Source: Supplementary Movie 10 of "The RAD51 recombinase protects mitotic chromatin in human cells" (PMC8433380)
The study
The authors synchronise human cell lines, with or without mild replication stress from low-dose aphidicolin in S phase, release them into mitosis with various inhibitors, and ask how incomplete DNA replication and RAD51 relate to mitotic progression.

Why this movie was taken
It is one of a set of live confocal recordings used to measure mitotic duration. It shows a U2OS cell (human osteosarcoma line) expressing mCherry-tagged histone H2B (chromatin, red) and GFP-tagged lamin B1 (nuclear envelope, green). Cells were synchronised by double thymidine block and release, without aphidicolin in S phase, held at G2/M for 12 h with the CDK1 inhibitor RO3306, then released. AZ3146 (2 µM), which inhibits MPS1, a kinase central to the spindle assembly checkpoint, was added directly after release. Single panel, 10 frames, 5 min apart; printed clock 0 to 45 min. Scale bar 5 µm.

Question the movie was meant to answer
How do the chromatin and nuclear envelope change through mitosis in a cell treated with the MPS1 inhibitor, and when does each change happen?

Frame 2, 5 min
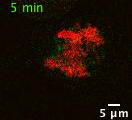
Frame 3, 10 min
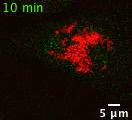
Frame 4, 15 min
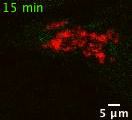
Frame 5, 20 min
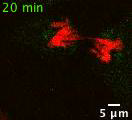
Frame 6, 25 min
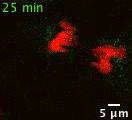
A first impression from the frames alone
The two chromatin groups at 5 min lie across the future division axis, and each daughter later has two lobes along that same direction. Seen: at 5 min two dense H2B groups stand about 13 µm apart on a line roughly perpendicular to the axis along which the sets separate at 15-20 min. From 25 to 45 min each daughter is a dumbbell whose lobes are again stacked across the division axis. This geometry argues further against premature anaphase at 5 min. Known: prometaphase chromosomes can form a ring around the nascent spindle. Inference: if anaphase starts before the ring collapses into a plate, each daughter may inherit two sides of a ring, and the 'waisted' nuclei may be optical sections through ring-shaped or strongly dished nuclei. The merged mass at 10 min is the main difficulty, because the ring would have to be hidden by tilt or partly filled.

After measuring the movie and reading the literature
Dumbbell daughter nuclei: ring inheritance not shown
In one cell dividing with the spindle checkpoint kinase MPS1 blocked, the chromosomes first spread across the coming division axis and both daughter nuclei later look waisted, but lying across the axis is what cells in the paper's other movies do too, and the idea that the lobes are the two sides of a chromosome ring is untested and has no clear support in this movie.

The geometry is real in this one cell, but most of it is ordinary, and the ring part cannot be settled from a single section every 5 min without a pole marker.

At 5 min the chromatin is an I-shaped mass whose dense ends lie about 12 µm apart at 66-70 degrees. The sets later separate along 171-164 degrees, so the ends lie nearly perpendicular to the future axis. They are one object at five of five thresholds and draw together to 8-9 µm by 10 min. That argues against anaphase at 5 min. Spindle poles at left and right would fit, but none is marked.

Both daughters become waisted, clearly from 30-35 min, with waist-to-lobe width near 0.5-0.6 at 40-45 min. The right one is notched on both sides, the left mainly on one.

Shared direction says little. In five movies, 9 of 10 daughters first lie 59-90 degrees to their separation line, including cells that formed plates. An anaphase set is simply wide across its spindle.

Nor does a notch need an uncollapsed ring. Movies 4 and 5 make full plates and each yields one notched daughter. Movie 8 makes a plate, then one set shows a central gap.

The ring itself is weak here. Movie 11, same inhibitor after aphidicolin, shows a large opening at 5 min, 45-94 µm2 at 11 of 12 settings. This cell has only small gaps, at most 4.5 µm2 at 5 min, and its centre is brightest. The sister lobes split 15:85 and 62:38. Stray chromosomes at 10 and 15 min lie where the small left lobe forms, although continuity is inferred.

Some measurements go the other way. Both daughters are notched in two of two inhibitor cells, against two of six daughters in the three other cells measured, and Movie 11 goes from ring to horseshoe daughters. An inhibitor effect on nuclear shape is therefore possible, but two cells cannot test it.

My best account is that MPS1 inhibition starts anaphase at 10-15 min, before alignment, and irregular clumps reform notched nuclei. The cause is inferred.

The paper uses these movies for timing (Fig. 5d) and counts bridges and lagging chromosomes (Supplementary Fig. 6h, i); I found no mention of lobes or rings. The nearest paper I opened, PMC5832872, describes the prometaphase rosette and equatorial ring. What it leaves new is only the untested link to daughter shape.

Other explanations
1. Ring inheritance (first reader): about 15% for this cell. For: same-inhibitor Movie 11 has a large opening at 5 min (45-94 µm2 at 11 of 12 settings, 1.9 at one) and then horseshoe daughters; in this cell small enclosed gaps of up to 4.5 µm2 do appear at 5 min at 7 of 12 settings. Against: no large opening here, none above 0.5 µm2 at 10 min, and the centre is the brightest radial bin (123 against 88-100 at 5 min, 180 at 10). Sister lobe shares differ, 15:85 and 62:38, though tilt and focus weaken that test. Also against the need for an uncollapsed ring: Movie 8 forms a full plate at 95-105 min, and one set then shows a central gap at 120-125 min; Movies 4 and 5 give notched daughters after plates. Movie 11's opening is enclosed at 5 min only, not at 10 min.
2. Section through a dished or folded solid nucleus as the optical cause of the waist: about 40%, overlapping the best reading. For: one-sided notches of 3.2-7.1 µm in Movies 4, 5 and 11, and a mostly one-sided notch in this left daughter. Against: the right daughter is notched on both sides.
3. Left upper lobe is a separate or out-of-focus chromosome group: about 55% for that lobe only. It does not explain the right daughter.
4. Anaphase at 5 min followed by re-merging: under 5%.
5. Artefact of display or compression: under 5%; shapes persist for four frames and three thresholds.

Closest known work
Nearest: PMC5832872 (opened, passages): prometaphase rosette around the nascent spindle, congression along the spindle surface, then an equatorial ring before bi-orientation; when centrosomes are already opposite the typical rosette is not formed. Same: chromosomes arranged round the spindle in early prometaphase. Left as new: only the untested link from ring to daughter-nucleus shape under MPS1 inhibition. PMC10822581 (opened, passages): toroidal nuclei as a chromosomal-instability marker, causes mostly unknown; no MPS1 or prometaphase ring in what I read. PMC5418449 (opened, passages): H2B time-lapse and mitotic defects with another MPS1 inhibitor; no lobe geometry seen. PMC11602486 (opened, passages): alignment needed for proper nuclei formation. PMC2408436 (not opened, abstract opening only): weak Mps1, weak checkpoint, lagging chromosomes.

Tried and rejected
Two separate groups at 5 min: rejected, one object at 5 of 5 thresholds. My first hole test found none here at one setting; a 12-setting sweep found small gaps (up to 4.5 µm2 at 5 min; up to 9.2 µm2 at 15 min, during separation), so 'no hole' is narrowed to 'no large opening'. My first view that the waists here were uniquely deep and two-sided: withdrawn. It came from a straight-axis measure; notch depth shows 6.5-7.1 µm in Movie 11 and 5.2-5.6 µm in Movie 5 against 3.6-3.7 µm here, and only the right daughter here is clearly two-sided. Orientation as a special sign: rejected, 9 of 10 daughters. Against that reading: later frames drift, to 30-34 deg for one Movie 4 daughter, 46-56 in Movie 6 and 50-55 in Movie 11, while this cell stays at 65-68; nuclei may simply rotate. The hole test is not ring-specific: it also picks up prophase gaps in Movie 6. Movie 8 daughters touch the frame edge and were viewed, not measured. Ten literature searches covered open titles and abstracts only.

